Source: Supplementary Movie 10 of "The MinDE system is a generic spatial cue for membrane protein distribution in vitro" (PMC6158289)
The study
The authors put purified E. coli proteins on flat supported lipid bilayers, with no cells present. MinD and MinE, given ATP, self-organize into patterns on the membrane. The study asks whether this affects other membrane-bound proteins.

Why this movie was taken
It is a higher-magnification view of MinD and MinE together with FtsZ-YFP-MTS, a truncated E. coli FtsZ fused to YFP and a membrane-targeting sequence, so it binds the membrane without its usual anchors. Green is mRuby3-MinD; yellow is FtsZ-YFP-MTS. Left two columns: without MinC, the Min protein that acts on FtsZ in cells. Right two columns: with MinC. Top row: high free Mg2+ (about 5 mM), where FtsZ-YFP-MTS alone is known to form thick filament bundles. Bottom row: low free Mg2+ (about 1 mM), where it is known to form small dynamic rings. ATP and GTP are present. The printed clocks differ by row: 0 to 195 s on top, 0 to about 450 s below. Scale bar lengths are not given here.

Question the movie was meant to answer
How do MinD and FtsZ-YFP-MTS behave on the membrane over time, and does this depend on MinC or free Mg2+?

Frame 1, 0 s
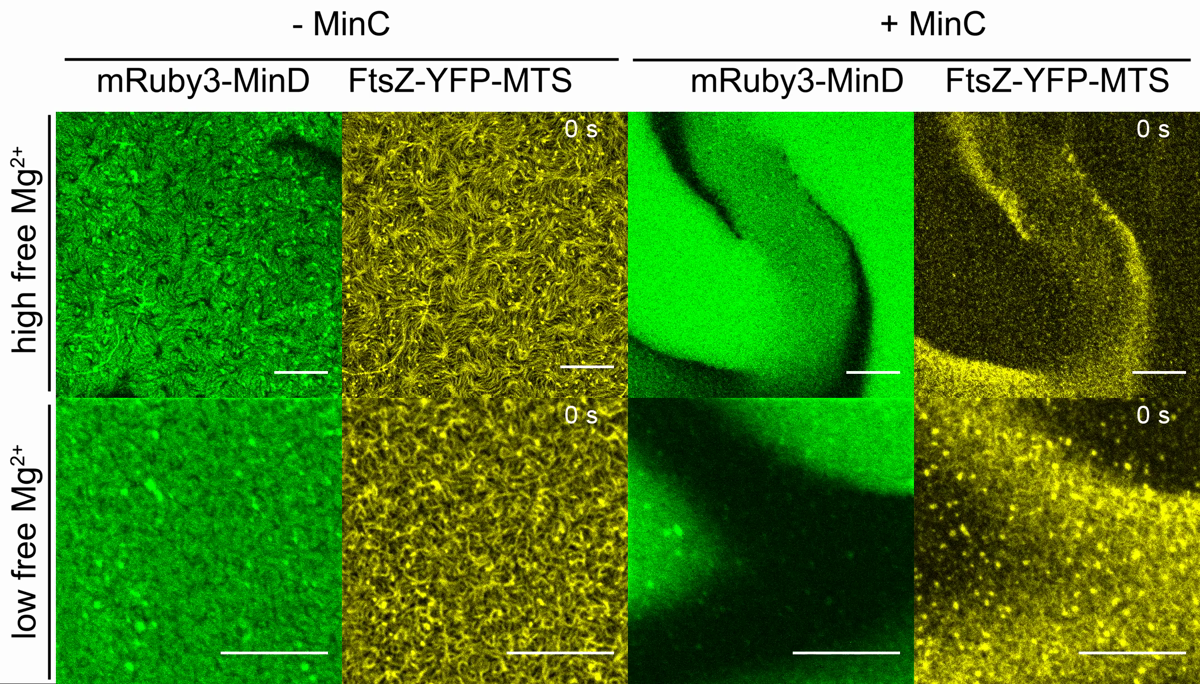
MinD binds ATP, dimerises and inserts into the bilayer, where it recruits more MinD as well as MinE. MinE then triggers ATP hydrolysis and sends MinD back to solution, and this cycle is known to produce travelling waves. FtsZ-YFP-MTS polymerises with GTP and holds the membrane through its own targeting sequence, so it needs no FtsA or ZipA. It has no known MinD-binding site, but its anchor is MinD's own targeting helix (PMC9262947), so the two may compete for membrane. MinC, when present, is recruited by MinD and is known to destabilise FtsZ filaments. The experiment asks whether FtsZ responds to the Min pattern and whether that requires MinC.

Without MinC, FtsZ already covers the membrane, as curved, swirling bundles at high Mg2+ and as a dense mesh of small arcs and rings at low Mg2+. MinD shares that membrane but is thinned along the FtsZ structures at both Mg2+ levels, most visibly as fine dark lines under the bundles, so filaments probably displace MinD locally. A MinD-free zone cuts one corner at high Mg2+; at low Mg2+ MinD is otherwise nearly even, probably because this small field lies within one wave.

With MinC, the two proteins occupy complementary zones: FtsZ is dense where MinD is sparse and scarce where MinD is dense. The bundle network is not visible, and at low Mg2+ FtsZ also forms bright spots. One frame cannot show whether these zones travel.

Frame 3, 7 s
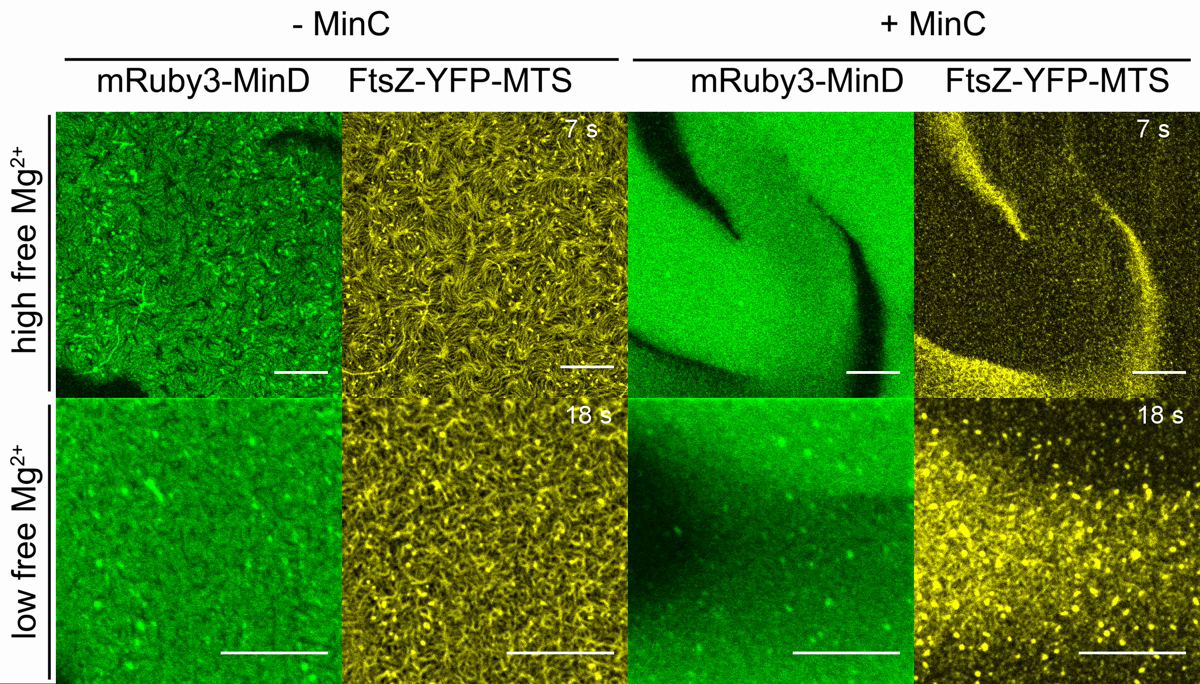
With MinC, the complementary zones do travel: MinD detaches behind sharp rear edges and rebinds as a gradual front, while FtsZ occupies the gap between. At low Mg2+, one MinD patch disappears within 9 s, and FtsZ fills that membrane by 18 s. MinD meanwhile builds up across much of the remaining gap, where the diffuse FtsZ layer starts to thin. The two overlap there, so FtsZ loss probably lags MinD arrival, as expected if filaments disassemble only after enough MinC has been recruited. At high Mg2+, the MinD-free band on one side shifts outward and FtsZ shifts with it, fading where MinD refills behind.

Without MinC, MinD at high Mg2+ also starts to clear from one corner, yet the FtsZ bundles there and elsewhere keep essentially their arrangement. At low Mg2+, a MinD-free edge just enters a corner, supporting the idea that this field lay within one wave; the FtsZ mesh remodels locally but stays dense. MinD passage alone therefore does not clear FtsZ here, though subtle density changes remain possible.

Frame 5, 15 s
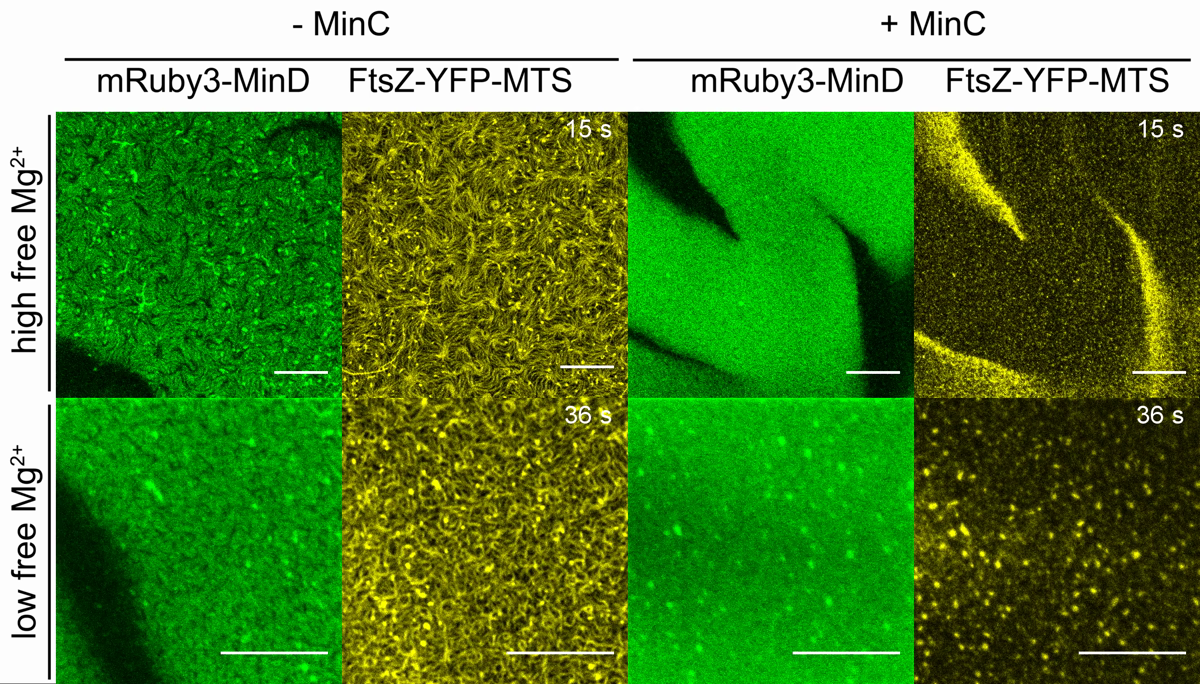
With MinC, FtsZ responds to MinD in both directions, each time with a delay. At low Mg2+, MinD fills the remaining gap by 27 s, while the diffuse FtsZ layer thins and is nearly gone by 36 s. This supports the idea that filaments fall apart as recruited MinC accumulates. Bright FtsZ spots persist, some apparently coinciding with MinD spots; they are probably less dynamic aggregates or membrane defects. At high Mg2+, MinD rapidly leaves a wide strip ahead of the lateral FtsZ band, but FtsZ has not yet filled it, so rebinding or repolymerisation probably takes several seconds.

Without MinC, a MinD-free zone sweeps in from one corner at low Mg2+, and MinD begins returning faintly behind it. FtsZ remains a continuous mesh but looks somewhat denser around the MinD-poor side. This hints that MinD and MinE may modulate FtsZ weakly without MinC, perhaps by competing for membrane, though one passage is not proof. The high-Mg2+ bundles keep their arrangement as MinD retreats farther.

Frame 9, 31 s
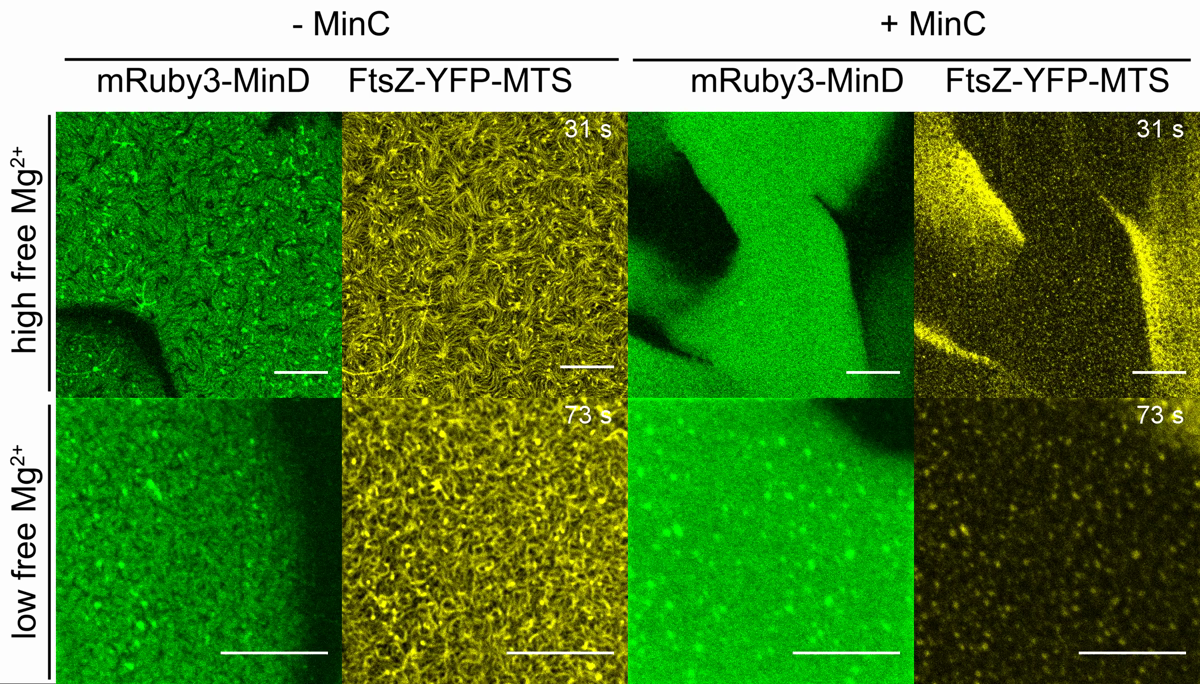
MinD's cycle keeps moving across the membrane, and FtsZ's response still depends strongly on MinC. With MinC at high Mg2+, FtsZ now fills much of the lateral strip that MinD left, densest along the sharp MinD border and fading outward. In the shrinking lower band, MinD returns and FtsZ recedes. MinD loss here widens the gaps along diffuse margins while the sharp borders barely move. At low Mg2+, MinD stays high until a corner opens at 64 s. Diffuse FtsZ appears there by 73 s, consistent with reassembly as MinC leaves with MinD. The FtsZ spots dim together with their background while the MinD spots barely change, so this is probably display scaling rather than focus or protein loss.

Without MinC, a MinD trough sweeps across the low-Mg2+ field between 36 and 73 s and MinD refills behind it. The FtsZ mesh never breaks, but it is roughly 10 to 20% denser within the trough than outside, and this denser region shifts with it, strengthening the case for MinC-independent modulation. At high Mg2+, a narrow trough passes bundles that keep their arrangement, probably because bundled filaments exchange and move less.

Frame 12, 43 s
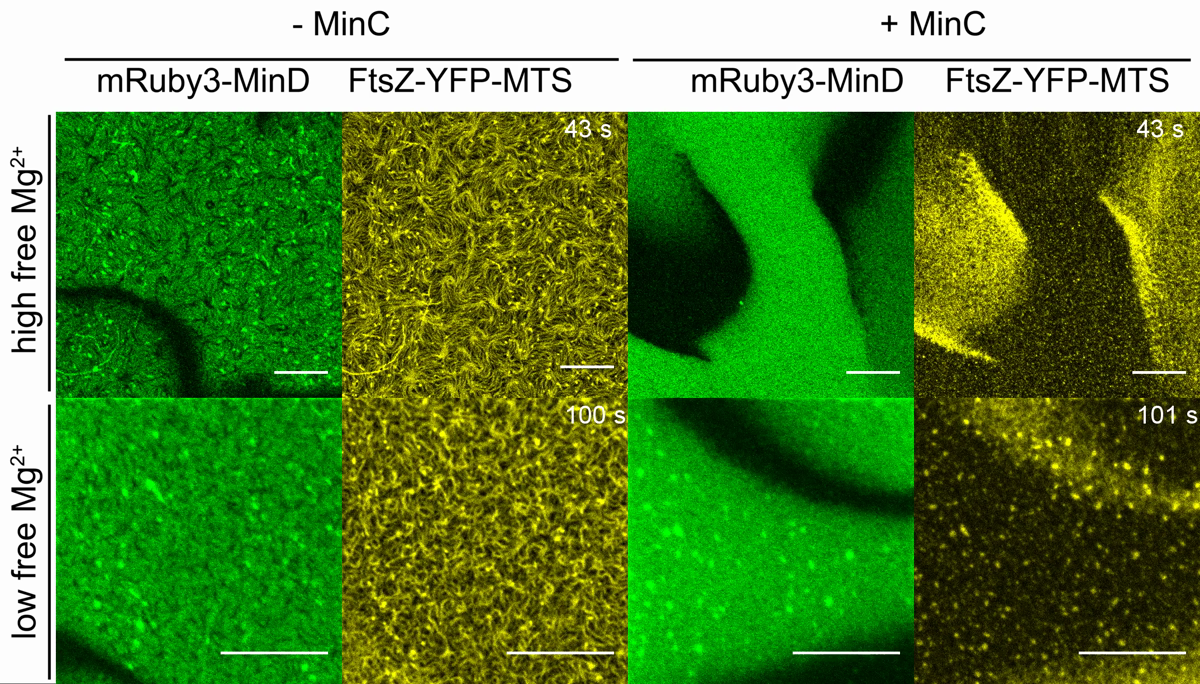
With MinC, FtsZ keeps rebuilding on whatever membrane MinD vacates. At high Mg2+, MinD drains from the strip separating two gaps until they merge by about 39 s. FtsZ then joins its two bands into one broad zone by 43 s, while thinning toward the corner where MinD returns. At low Mg2+, MinD closes in behind a trough that moves inward from one corner. Diffuse FtsZ trails it as a band overlapping the returning MinD, as expected if FtsZ both assembles and disassembles with a lag. Another trough is entering from the opposite side, with faint FtsZ beginning there. The FtsZ spots brighten again even under dense MinD, so they probably resist MinC, and their earlier dimming was likely a display change.

Without MinC, MinD refills the low-Mg2+ field by 82 s and the FtsZ mesh becomes more even but stays continuous, consistent with weak modulation. At high Mg2+, a MinD trough expands outward across bundles that keep their arrangement, so MinD turnover alone does not dismantle them.

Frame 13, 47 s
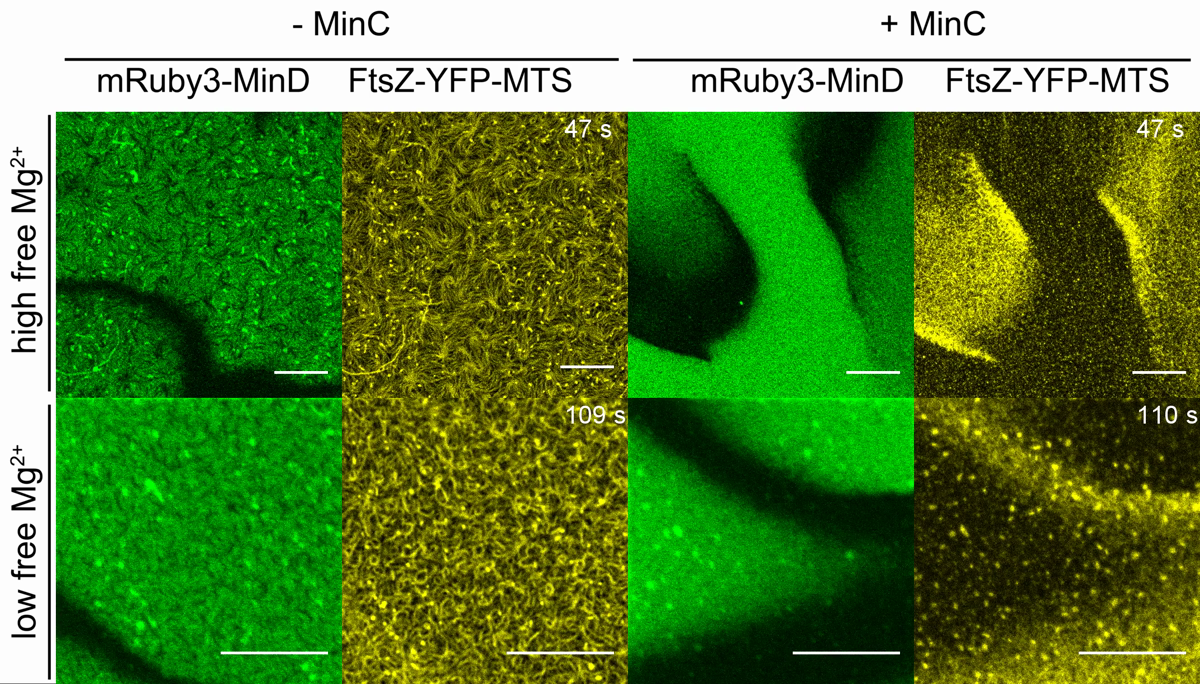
With MinC, FtsZ assembly and clearance run at the same time on opposite sides of each MinD trough. At low Mg2+, MinD refills behind the inward-moving trough, and the FtsZ that overlapped it in the corner is now largely gone except for spots. FtsZ instead concentrates into a brighter band along the trough. MinD also drains from the opposite side, narrowing its patch to a wedge, and diffuse FtsZ rises there. This is the expected order if MinC leaves and returns with MinD. At high Mg2+, MinD starts returning faintly inside one gap, yet FtsZ there remains a dense, fine mesh, probably because too little MinC has yet been recruited.

Without MinC, MinD troughs at high Mg2+ spread and join, while FtsZ bundles keep their layout; they dim evenly across the field without losing sharpness, so that is probably display scaling. At low Mg2+, a new trough advances from a corner. FtsZ arcs and rings still fill the membrane, but they are about a fifth denser inside the trough than outside, so FtsZ again responds locally to MinD loss without MinC.

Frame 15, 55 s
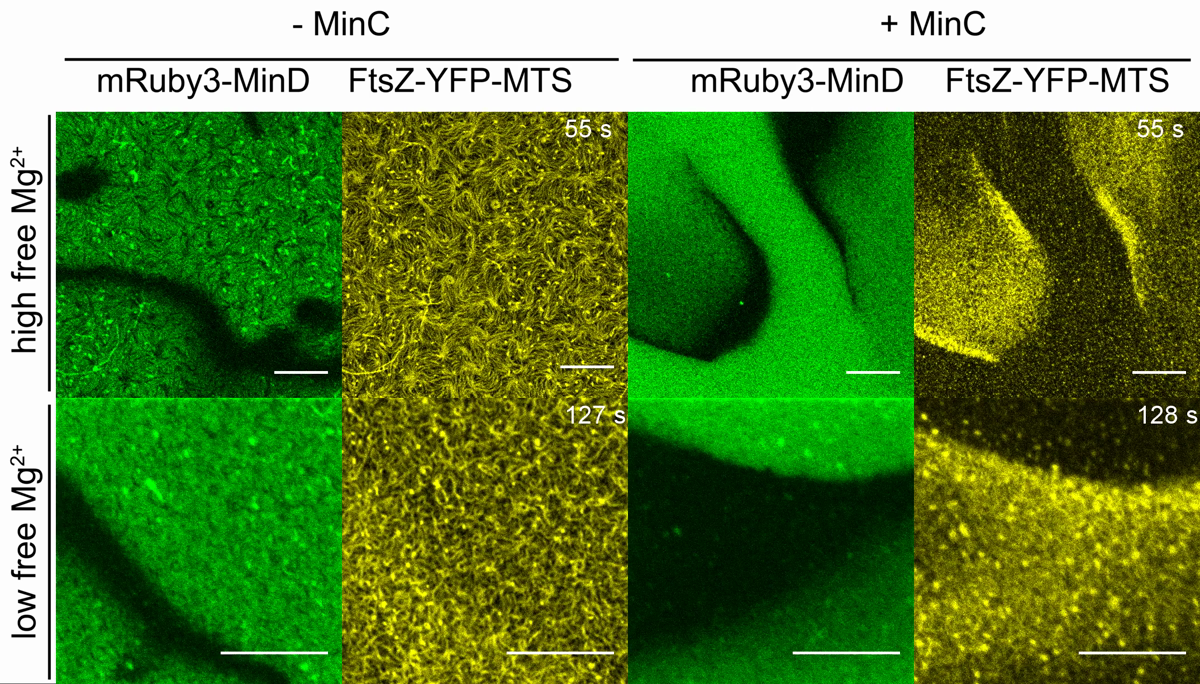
With MinC, FtsZ rebuilds across almost the whole low-Mg2+ gap once MinD lets go. The MinD wedge shrinks to a remnant by 119 s, where FtsZ is still sparse, and disappears by 128 s as FtsZ fills in. MinD spots there largely fade with the wedge while FtsZ spots stay, so MinD still cycles at those sites. MinD is already returning faintly in one corner, but FtsZ remains dense, again suggesting that sparse MinD carries too little MinC to clear filaments. At high Mg2+, MinD thickens inside both gaps and FtsZ thins there, staying densest along the sharp borders where MinD is lowest.

Without MinC, small MinD holes open ahead of the high-Mg2+ trough, one merging with it, probably where MinE locally outpaces MinD rebinding. The bundles keep their layout, yet FtsZ in the trough and the newly refilled area behind it is a few percent denser than ahead, a faint version of the low-Mg2+ response. As the low-Mg2+ trough advances, the FtsZ mesh stays continuous but is more than 20% denser within it, favouring MinC-independent modulation.

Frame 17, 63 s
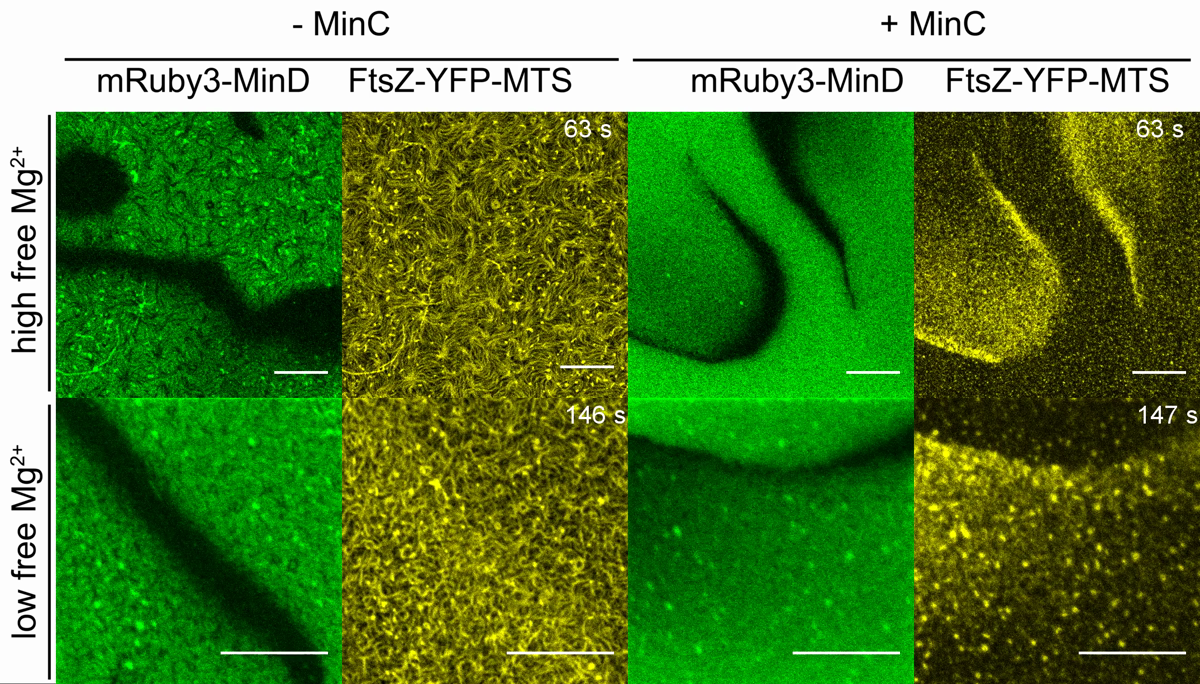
With MinC, FtsZ disassembles in the order in which MinD returns. At low Mg2+, MinD spreads from the corner where it first rebound and by 147 s has refilled nearly the whole gap, except a narrow trough along the sharp border. Diffuse FtsZ is lost first where MinD has been back longest. It survives toward the trough and on the side refilled last, overlapping intermediate MinD, which fits filaments tolerating MinC until enough has accumulated. The FtsZ spots again outlast the mesh. At high Mg2+, MinD thickens inside both gaps and FtsZ fades there to bands along the sharp borders. Where one trough widens, its FtsZ band extends too, so assembly continues at the edge MinD is leaving.

Without MinC, the high-Mg2+ MinD hole grows and others merge into the trough. FtsZ bundles keep their layout but are about 5% denser across the MinD-poor membrane. The low-Mg2+ trough moves inward with MinD refilling behind it. The FtsZ mesh stays continuous and is about 15 to 20% denser in the trough, so the MinC-independent effect follows the wave but stays far smaller than clearance by MinC.

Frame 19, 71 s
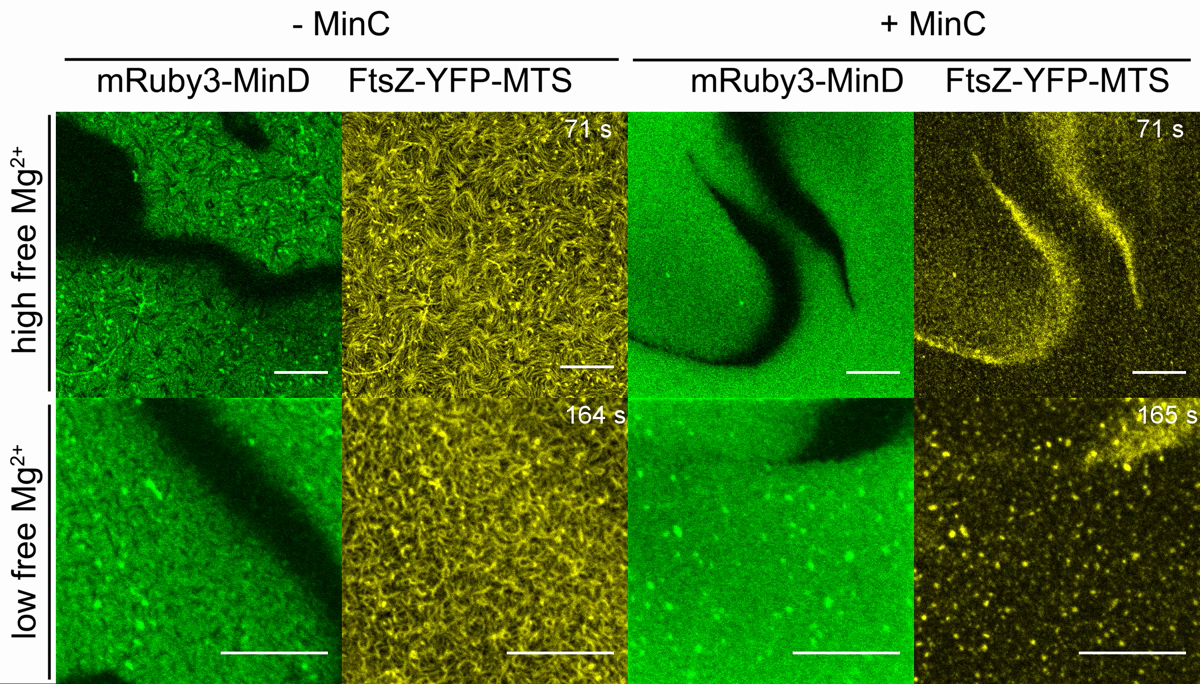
With MinC, FtsZ's territory now shrinks to the membrane MinD has most recently left. At low Mg2+, MinD closes one end of the trough by 156 s, where a thin FtsZ band briefly remains, then is nearly gone by 165 s except for spots. MinD simultaneously clears the opposite corner, and FtsZ rebuilds there. At high Mg2+, MinD leaves one edge of the upper trough and returns on its other side, so the trough shifts sideways. The FtsZ band sits toward the refilling side, as expected if both assembly and MinC-driven loss lag MinD.

Without MinC, the high-Mg2+ MinD hole joins the trough while MinD refills the trough's other end; FtsZ bundles keep their layout but are about 6% denser on this MinD-poor membrane. MinD also marks a persistent star and long arc seen in FtsZ, so displacement by bundles is not universal. MinD at these sites disappears when a trough covers them while FtsZ stays bright, so this is cycling MinD, perhaps on excess membrane, rather than signal bleed-through. At low Mg2+, the trough moves on and another enters behind it; the FtsZ mesh remains over 10% denser inside the trough, less than earlier in its passage.

